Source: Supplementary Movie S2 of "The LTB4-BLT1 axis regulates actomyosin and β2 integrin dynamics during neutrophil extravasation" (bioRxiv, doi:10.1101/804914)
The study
The authors inject heat-killed E. coli bioparticles (BPs) into the hind footpad of anaesthetised mice as a sterile inflammation model, image neutrophils in the live animal by two-photon intravital microscopy, and test what LTB4 and its receptor BLT1 do in their behaviour in blood vessels.

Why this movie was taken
It is part of setting up the model with transferred cells. Neutrophils from the bone marrow of a wild-type mouse were labelled with a dye (CellTracker Green CMFDA, green) and injected into the tail vein of wild-type recipients. Blood vessels are labelled with anti-CD31 antibody (blue). Left panel: footpad injected with saline. Right panel: footpad injected with E. coli BPs. Imaging at about 1.5 h after footpad injection; maximum intensity projections of Z-stacks, stacks about 6-10 s apart. Each panel has its own clock (min:sec), ending near 11:47 (left) and 10:38 (right). Scale bars 50 µm.

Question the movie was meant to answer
Where are the transferred neutrophils relative to the vessels, how do they move over time, and does this differ between the two injections?

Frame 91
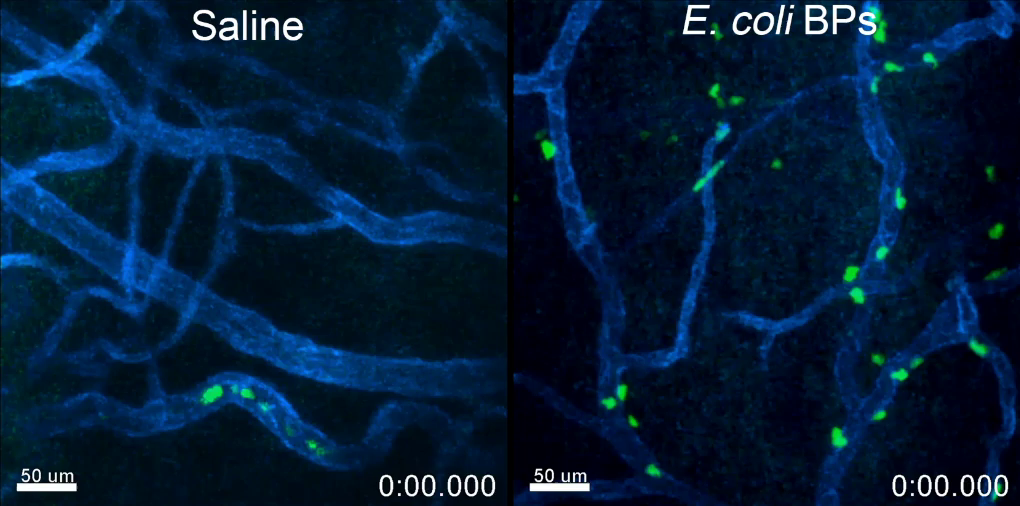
The footpad's microvessels are tubes of endothelial cells, outlined here by CD31, and the CMFDA-labelled cells are donor neutrophils that reached them through the blood. In other tissues, resting neutrophils mostly sweep past in the flow. When resident cells sense microbial products, the endothelium displays selectins and integrin ligands, and neutrophils roll, arrest, crawl and cross the wall, mainly in postcapillary venules. LTB4, made largely by neutrophils themselves, can amplify this through BLT1. The experiment asks how far wild-type donor cells go along this path after saline or dead bacteria.

At about 1.5 h, the two tissues already differ. In the saline footpad, only a few neutrophils are present, all within one winding vessel, while the wide neighbouring vessels and the tissue are empty; their patchy, broken outlines may mean they are moving during the stack. In the bioparticle footpad, some two dozen or more neutrophils are spread through the network, many along vessel margins and at branches, and one is stretched along a narrow vessel. Several others lie away from any CD31-marked wall, so some have probably already emigrated, although flattened depth cannot separate cells inside a vessel from those above or below it. Whether any are arrested or crawling needs later frames.

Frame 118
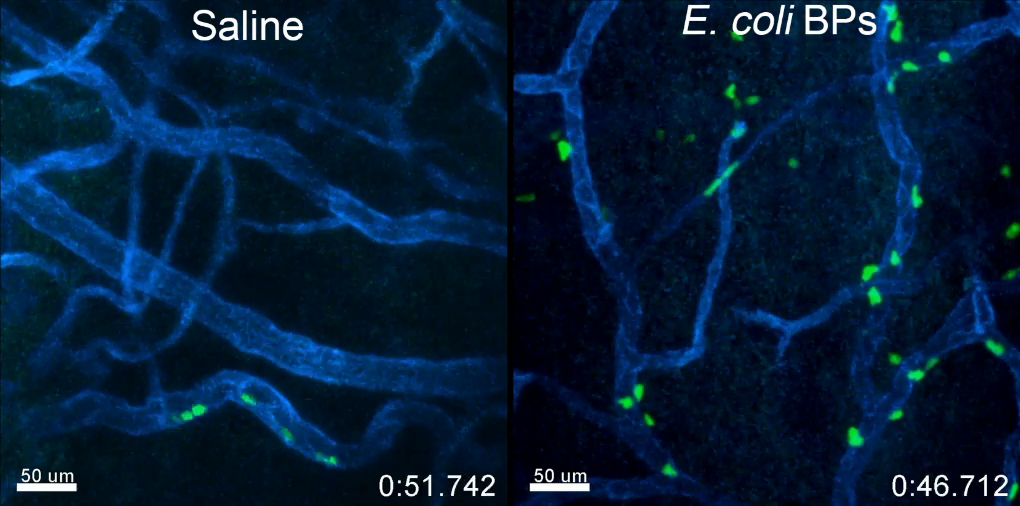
In the saline footpad, donor neutrophils are passing through rather than settling. The first group is gone from the winding vessel by 0:05, when CMFDA spots are strung along the wide neighbouring vessel; that vessel carries another row at 0:11 and is clear by 0:17. Both vessels then stay clear until a group appears at the winding vessel's entrance at 0:46 and a row lies along its bends at 0:51. If the first became the second, those cells advanced at least 100 µm in under 6 s, roughly 20-40 µm/s, which would fit rolling or slow flow without firm arrest. A row may be one cell caught at successive depths during a stack, so the earlier count of "a few" may be too high.

In the bioparticle footpad, nearly every neutrophil keeps its place against the vessels for 47 s, as cells and CD31 walls drift together. Those inside vessels are therefore held against flow, probably by activated integrins; the stretched cell is perhaps also wedged in its narrow vessel. One cell above a side branch of the large vessel already edges about 7 µm toward it, perhaps by crawling. No crossing of the wall is visible.

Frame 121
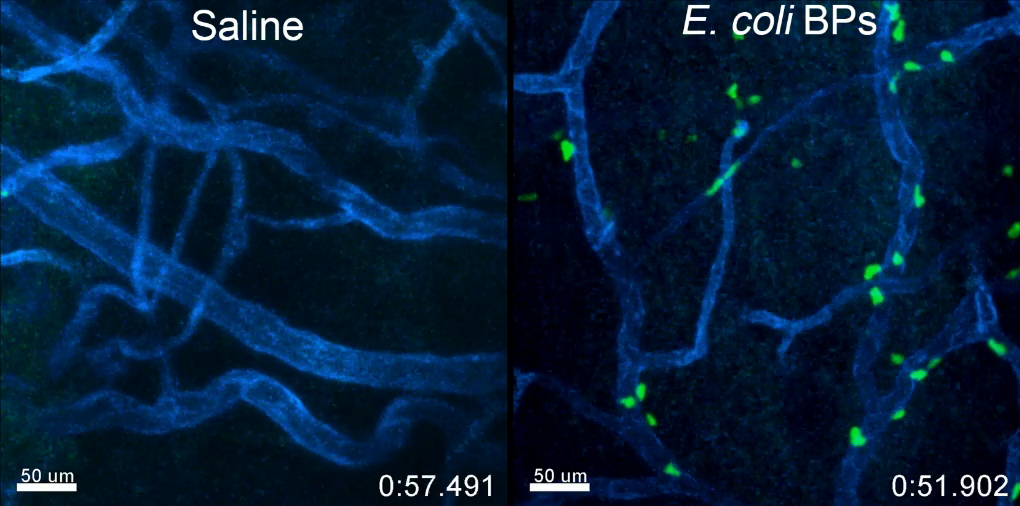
In the saline footpad, the vessel walls again fail to hold the donor neutrophils. The whole row in the winding vessel has gone one stack later, under 6 s, with no cell left on the endothelium. This supports transit over firm arrest, and it fits the idea that the row was one or a few moving cells sampled repeatedly. A single small CMFDA signal now sits where the wide vessel meets a branch at the edge of the field. The tissue has just shifted and brought this spot into view, so it does not report a new arrival; whether it is a held neutrophil needs later frames. Rolling and free flow cannot be separated at this sampling rate.

In the bioparticle footpad, the neutrophils keep their places relative to the CD31 walls, including the stretched cell. Five seconds is too short to reveal crawling, but the same interval emptied the saline vessel, so the contrast in retention holds.

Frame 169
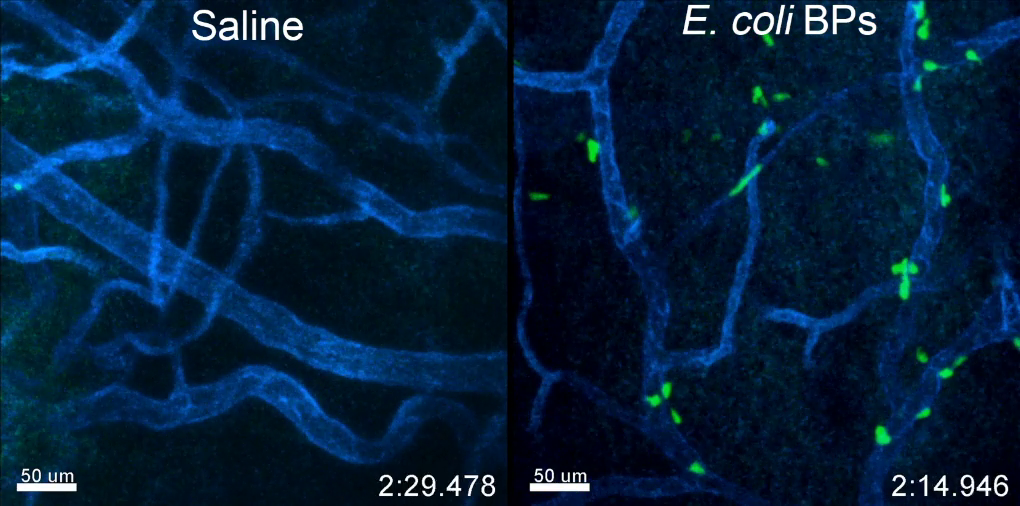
In the bioparticle footpad, crawling is now clear in at least two neutrophils. Where a side branch meets the large vessel, one cell closes the gap to two others step by step until all three touch by about 2:09. Corrected for tissue drift, it moves roughly 10 µm in 83 s, far slower than cells carried in flow. An elongated cell lying off a thin vessel at the edge moves about 12 µm toward that vessel, near 10 µm/min. Both are probably moving by actin-driven crawling. The partners' own LTB4 could draw the first one in, but one approach cannot separate that from random crawling. Most other neutrophils stay put, and the stretched cell shifts only 2-3 µm, so there is no clear emigration. Traffic continues too: a streak lies in the other large vessel at 2:04 and is gone one stack later.

In the saline footpad, a few spots pass near 1:08, and one bright body bends round a small branch vessel at 1:14 and is gone by 1:20. The small signal at the wide vessel's branch stays in place through 2:29. It may be a held cell, but at about 5 µm across it is smaller than the other neutrophils, so a cell fragment or fixed fluorescence in the wall is also possible.

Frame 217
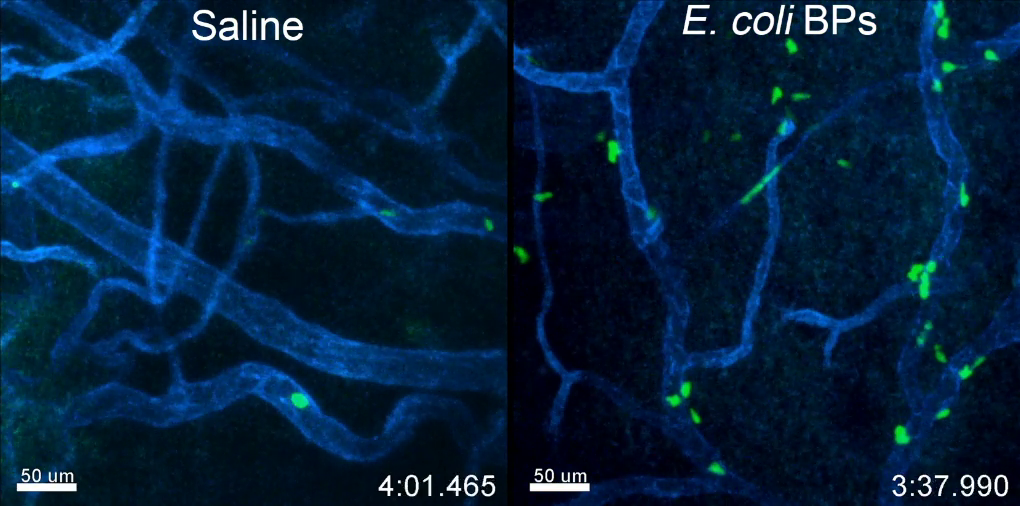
A donor neutrophil in the saline footpad slows and arrests. It enters the winding vessel at its capillary end at 3:38, lies about 77 µm further along at 3:44, covers 52 µm by 3:50 and 14 µm by 3:55, then keeps that place at 4:01. If this is one cell, as the orderly steps suggest, it slowed from about 13 to 9 to 2 µm/s before stopping. That is the sequence expected when selectin-supported rolling gives way to integrin adhesion, though slowing flow could contribute. Elsewhere cells still pass: a row crosses the wide vessel at 3:15, and spots lie in a third vessel at 4:01. The small signal at the wide vessel's branch remains.

In the bioparticle footpad, held neutrophils adjust shape and position. The trio at the side branch stays together. The stretched neutrophil extends one end about 8 µm along its narrow vessel, away from the crossing thin vessel, while the other end barely moves. The elongated cell at the edge crawls another 13 µm until it touches the thin vessel; whether it is in the tissue or in a poorly labelled capillary is unclear. One cell comes down the large vessel from 3:22, slows to a few µm/s and lies beside the trio at 3:32, but is gone at 3:38, when spots appear farther along. It was probably rolling, and it was not caught.

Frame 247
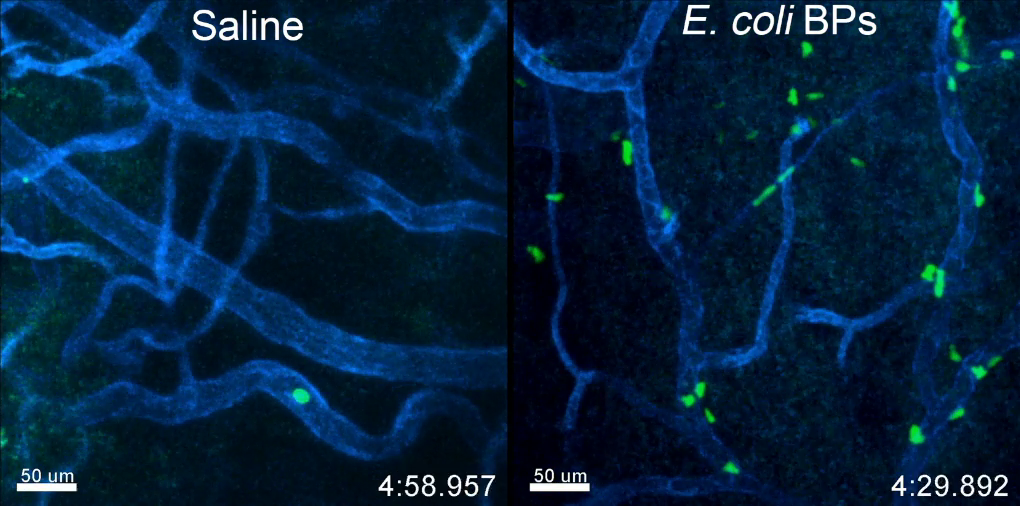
In the saline footpad, the neutrophil in the winding vessel remains arrested. It keeps its place against the CD31 walls from 4:01 through 4:58, so its bonds have now held for a minute. Integrins probably carry this adhesion. Unstimulated muscle venules also hold some leukocytes (PMC2217554), so an occasional stop does not by itself show inflammation. Cells still pass by in the wide vessel, including a row at 4:47 gone by 4:53. Saline vessels can thus hold single cells, but rarely.

In the bioparticle footpad, retention and traffic coexist. At 3:53 spots line one large vessel; a streak lies farther along it at 4:03, an extra body sits beside three held neutrophils at the vessel's lower junction at 4:09, and it is gone by 4:14. This is perhaps one cell that covered about 110 µm in 5 s, slow enough to be rolling, and reached held cells without staying. Most others stay held after drift. The trio packs into two overlapping bodies, so the third cell is hidden or has left unseen. The stretched neutrophil stops extending and narrows at a gap, suggesting a thin waist or two cells in file. No wall crossing is evident.

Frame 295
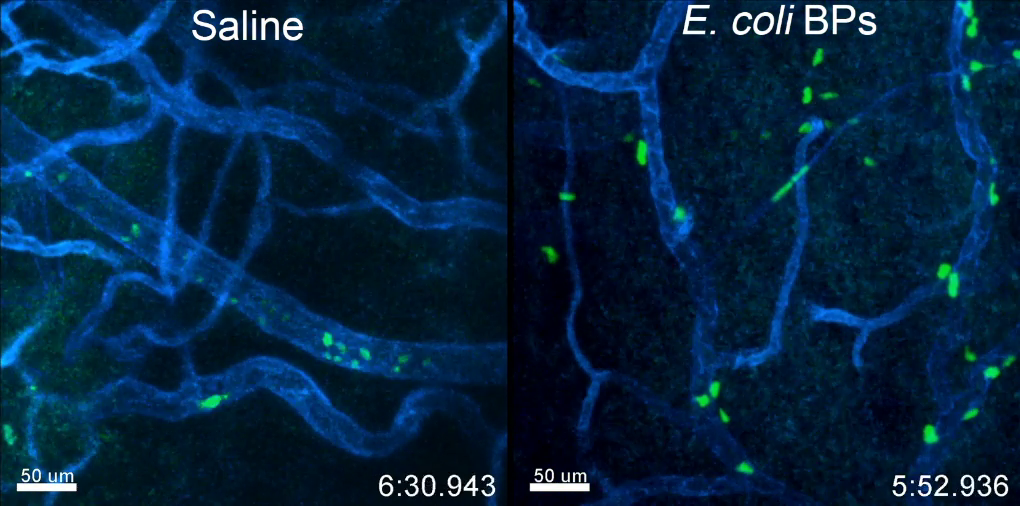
In the saline footpad, the neutrophil that stopped in the winding vessel lets go, so its arrest was temporary. It holds its place through 5:39, about 104 s after it stopped at 3:55. Meanwhile a second neutrophil comes out of the capillaries at 5:27 and moves down the vessel toward it. At 5:44 both places are empty and one long smear lies further along. The newcomer may have knocked it loose, or a surge of flow could have moved both. A compact cell sits at the next bend at 5:50 and 5:56, and the vessel is clear by 6:13. If this is the freed cell, it covered about 87 µm in 11.5 s, near 8 µm/s, which fits rolling. Another neutrophil enters at 6:13 and advances at about 9 µm/s; at 6:30 many spots fill a long stretch of the wide vessel, some side by side, so several cells are probably passing. The small branch signal stays, and so does a dim granular patch away from CD31 near the edge, which looks more like tissue fluorescence than a neutrophil.

In the bioparticle footpad, almost all neutrophils keep their places after drift; one appears in a large vessel at 4:40 and has left by 4:45. The gap in the stretched neutrophil closes by about 5:01, which fits either a refilled waist or two cells meeting in file. No wall crossing is visible.

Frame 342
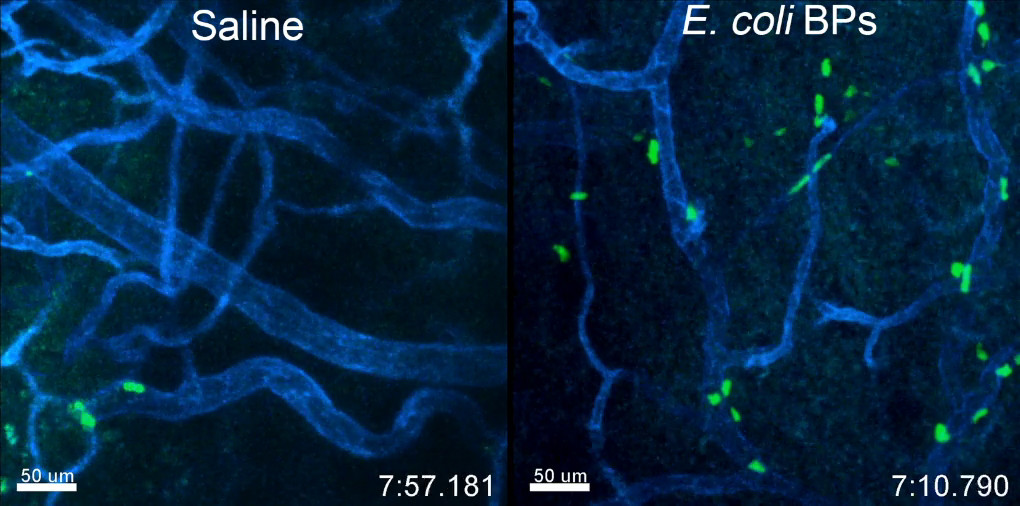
In the bioparticle footpad, neutrophils are rearranging slowly while still retained. Two cells near the tip of a thin vessel, where it ends or leaves the imaged depth, close on each other until they touch at about 7:00. After drift correction the gap shrinks roughly 13 µm in 78 s, and a third cell beyond them shifts the same way. A neighbour edges away, so LTB4-guided clustering is possible but not shown. The stretched neutrophil reverses: having earlier extended away from the crossing thin vessel, it now pushes its opposite end about 12 µm along the narrow vessel past that crossing, while its rear lags. Steady flow could not push it both ways, which favours crawling. A gap reopens from 6:44, which fits a thin waist or two cells in file. Spots beside the three neutrophils at the other large vessel's lower junction at 6:03 are gone by 6:08, so some cells still pass.

In the saline footpad, traffic clears quickly: the crowded wide vessel is almost empty at 6:36, one stack later, and the winding-vessel neutrophil is probably the one far downstream at 6:42. New cells enter that vessel from the capillaries from 7:28, and one lingers at its entrance between 7:34 and 7:39. A long row fills the wide vessel at 7:51 and is gone by 7:57, when two touching neutrophils sit at the capillary mouth of the winding vessel.

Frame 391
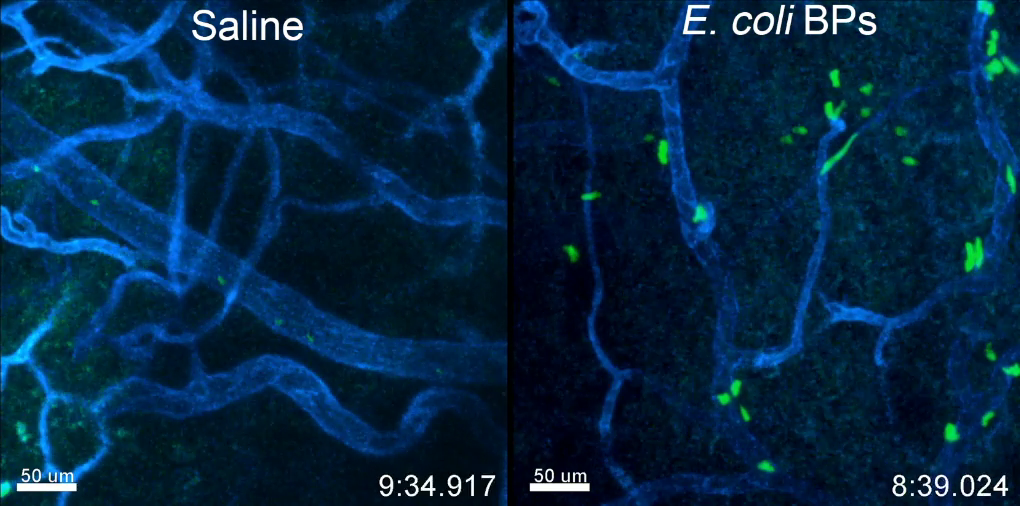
In the bioparticle footpad, several retained neutrophils now crawl. After drift correction, both ends of the stretched neutrophil advance 20-25 µm along its narrow vessel in 88 s, near 15 µm/min, as its rear clears the crossing vessel. Its gap moves forward with it until about 7:31 and then fills, so the gap belonged to the cell or cells rather than to overlap with the crossing vessel; one body with a travelling waist now seems more likely than two in file. The trio, packed into two bodies since about 4 min, elongates side by side and shifts about 17 µm up beside the large vessel. Extra dim cells appear around the thin vessel's tip, either gathering there or entering the imaged depth, so emigration remains unproven.

In the saline footpad, the two neutrophils at the capillary mouth of the winding vessel stay for about 40 s, through 8:37, and are gone by 8:43. They may have adhered or been held up at the narrow outlet. Others pass them in rows at 8:14, so the winding vessel beyond still flows; one of these pauses near its bend at 8:31-8:37. Both large vessels carry spots at 8:48, and a large body sits at a capillary branch point only at 8:54. The winding vessel is then empty, while faint spots cross the wide one at 9:34. Only the small signal at the wide vessel's branch and the dim patch stay put.

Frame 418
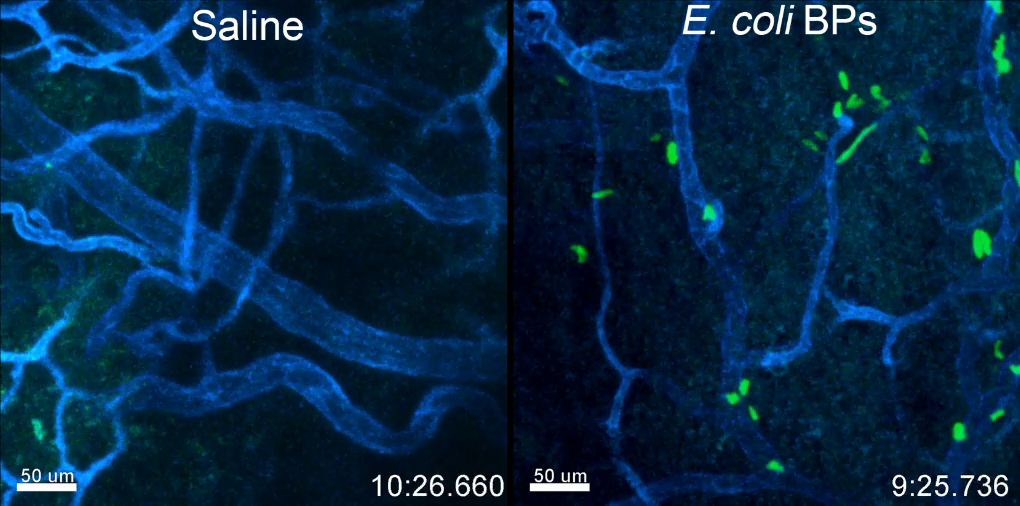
In the saline footpad, a few donor neutrophils now slow down in a narrow capillary. The winding and wide vessels carry almost no traffic, although a row passes through a branch at the far edge at 9:57. At the same time two neutrophils sit in the thin link between two capillary branch points. They remain at 10:09, one is seen at the upper branch point at 10:15, and none by 10:20. If that is the leading cell, it advanced about 15 µm in 17 s, under 1 µm/s. This is probably the delay of squeezing through a tight lumen, or slow local flow, rather than firm adhesion. The small signal at the wide vessel's branch has not moved.

In the bioparticle footpad, the stretched neutrophil keeps crawling: after drift correction, both ends advance 10-13 µm in 47 s, near 15 µm/min. Two cells beside the thin vessel move toward it, while another beyond its tip moves away, so there is no common direction to indicate an LTB4 gradient. The trio's two packed bodies shorten, overlap and shift about 8 µm further. A gap now separates them from the large vessel's CD31 wall, so they may be crawling in the tissue or in an unlabelled branch. The three neutrophils at the other large vessel's lower junction stay put, and no wall crossing is evident.

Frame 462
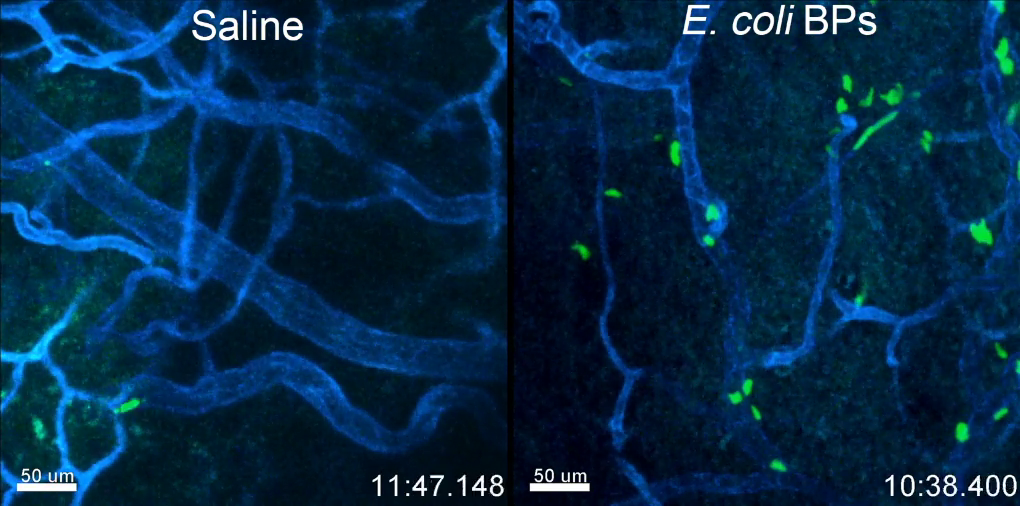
In the bioparticle footpad, neutrophils are still being held while earlier arrivals crawl and gather. Beyond the thin vessel's tip, irregularly shaped neutrophils that were apart draw together, and by about 9:57 two or more form a clump beside the narrow vessel, close to the leading end of the stretched cell. Most lie away from bright CD31, so this could be early clustering in the tissue, perhaps LTB4-guided, or a chance meeting. The stretched neutrophil advances about 15 µm after drift correction, near 13 µm/min. A new cell appears at the forked vessel by 9:46, and another just below the one at the large vessel's loop by 10:02. Both remain through 10:38, so they were probably newly caught, though the second could have emerged from overlap. The cell lying crosswise over the thin vessel near the edge crawls back off it, toward the side it came from. Moving across rather than along the lumen suggests it is outside the vessel, but flattened depth cannot prove emigration.

In the saline footpad, traffic stays sparse: a few spots in the winding vessel at 11:18 are gone by 11:24. A neutrophil appears in the capillaries at 11:35 and, if it is the same cell, lies elongated near the winding vessel's entrance 11.5 s later, having moved at roughly 4 µm/s. Like earlier cells, it shows that the capillaries drain into that vessel, making it probably a venule. The small signal at the wide vessel's branch and the dim patch are unchanged.

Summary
Footpad vessel walls decide whether circulating neutrophils pass or stay. In other tissues, microbial products make endothelium display selectins and integrin ligands, and neutrophil LTB4 can strengthen recruitment. In the saline footpad, CMFDA-labelled donors mostly swept through: rows came and went within one or two stacks (0:51-0:57), and the crowded wide vessel at 6:30 had emptied one stack later. Cells entered the winding vessel from capillaries and moved along it at a few to about 40 µm/s. One slowed, stopped at 3:55 for about 104 s, and let go as a second neutrophil arrived. Two others were held at the capillary mouth for about 40 s (7:57-8:37). A small signal at the wide vessel's branch, brought into view by tissue drift at 0:57, never moved; it may be a held cell, but is smaller than a neutrophil.

In the bioparticle footpad, nearly thirty neutrophils were present at 0:00 and most of those that stayed in view were retained through 10:38, while a few passed. Some crawled, at a few to about 17 µm/min; neutrophils crawl at about 10 µm/min inside inflamed muscle venules (PMC4007766). Retention and crawling probably depend on integrins.

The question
The movie answers this partly. In saline, donor neutrophils are few, lie inside vessels and move through quickly, with brief, rare holding (0:00, 3:55-5:39, 7:57-8:37, 11:47). After bioparticles, many are held along vessel walls and at branches, some crawl, and several lie away from visible CD31 (0:00, 4:29, 8:39, 10:38). The difference in number and retention is clear for these two fields. The study's companion movie of LyzM-GFP mice shows a similar contrast in another pair of fields, which supports it without measuring how general it is. Emigration is not settled: projections flatten depth, some vessels label faintly, and no wall crossing was seen. LTB4 and BLT1 were not tested here.

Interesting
First, neutrophils gather. Three meet at a side branch by 2:09, pack into two bodies, and from about 7:00 move together roughly 30 µm, ending apart from the large vessel's CD31 wall. Others clump beyond the thin vessel's tip by 9:57. They may guide one another with LTB4, or simply follow the same surface. The movement is sure, the cause unknown. Mixed wild-type and BLT1-deficient donors would test it.

Second, the stretched neutrophil reverses. It extends and shifts 10-20 µm one way along its narrow vessel until about 4:15, pauses, then from about 6:30 travels roughly 60 µm the other way. Steady flow cannot explain both directions, so I am fairly sure it crawls, unless capillary flow itself reversed. In infected mouse skin, neutrophils crawl inside capillaries on β2 and α4 integrins and reduce perfusion (PMC4192594). Fluorescent dextran with fast line scans would show flow around it.

Third, the saline vessel stops one neutrophil and releases it just as another arrives. Unstimulated muscle venules also hold some leukocytes (PMC2217554), and anaesthesia, injection or imaging may add to this. A collision or a surge of flow could have freed it. I am sure of the stop, less of the cause of release. Integrin-blocking antibody, uninjected footpads and faster imaging would test this.

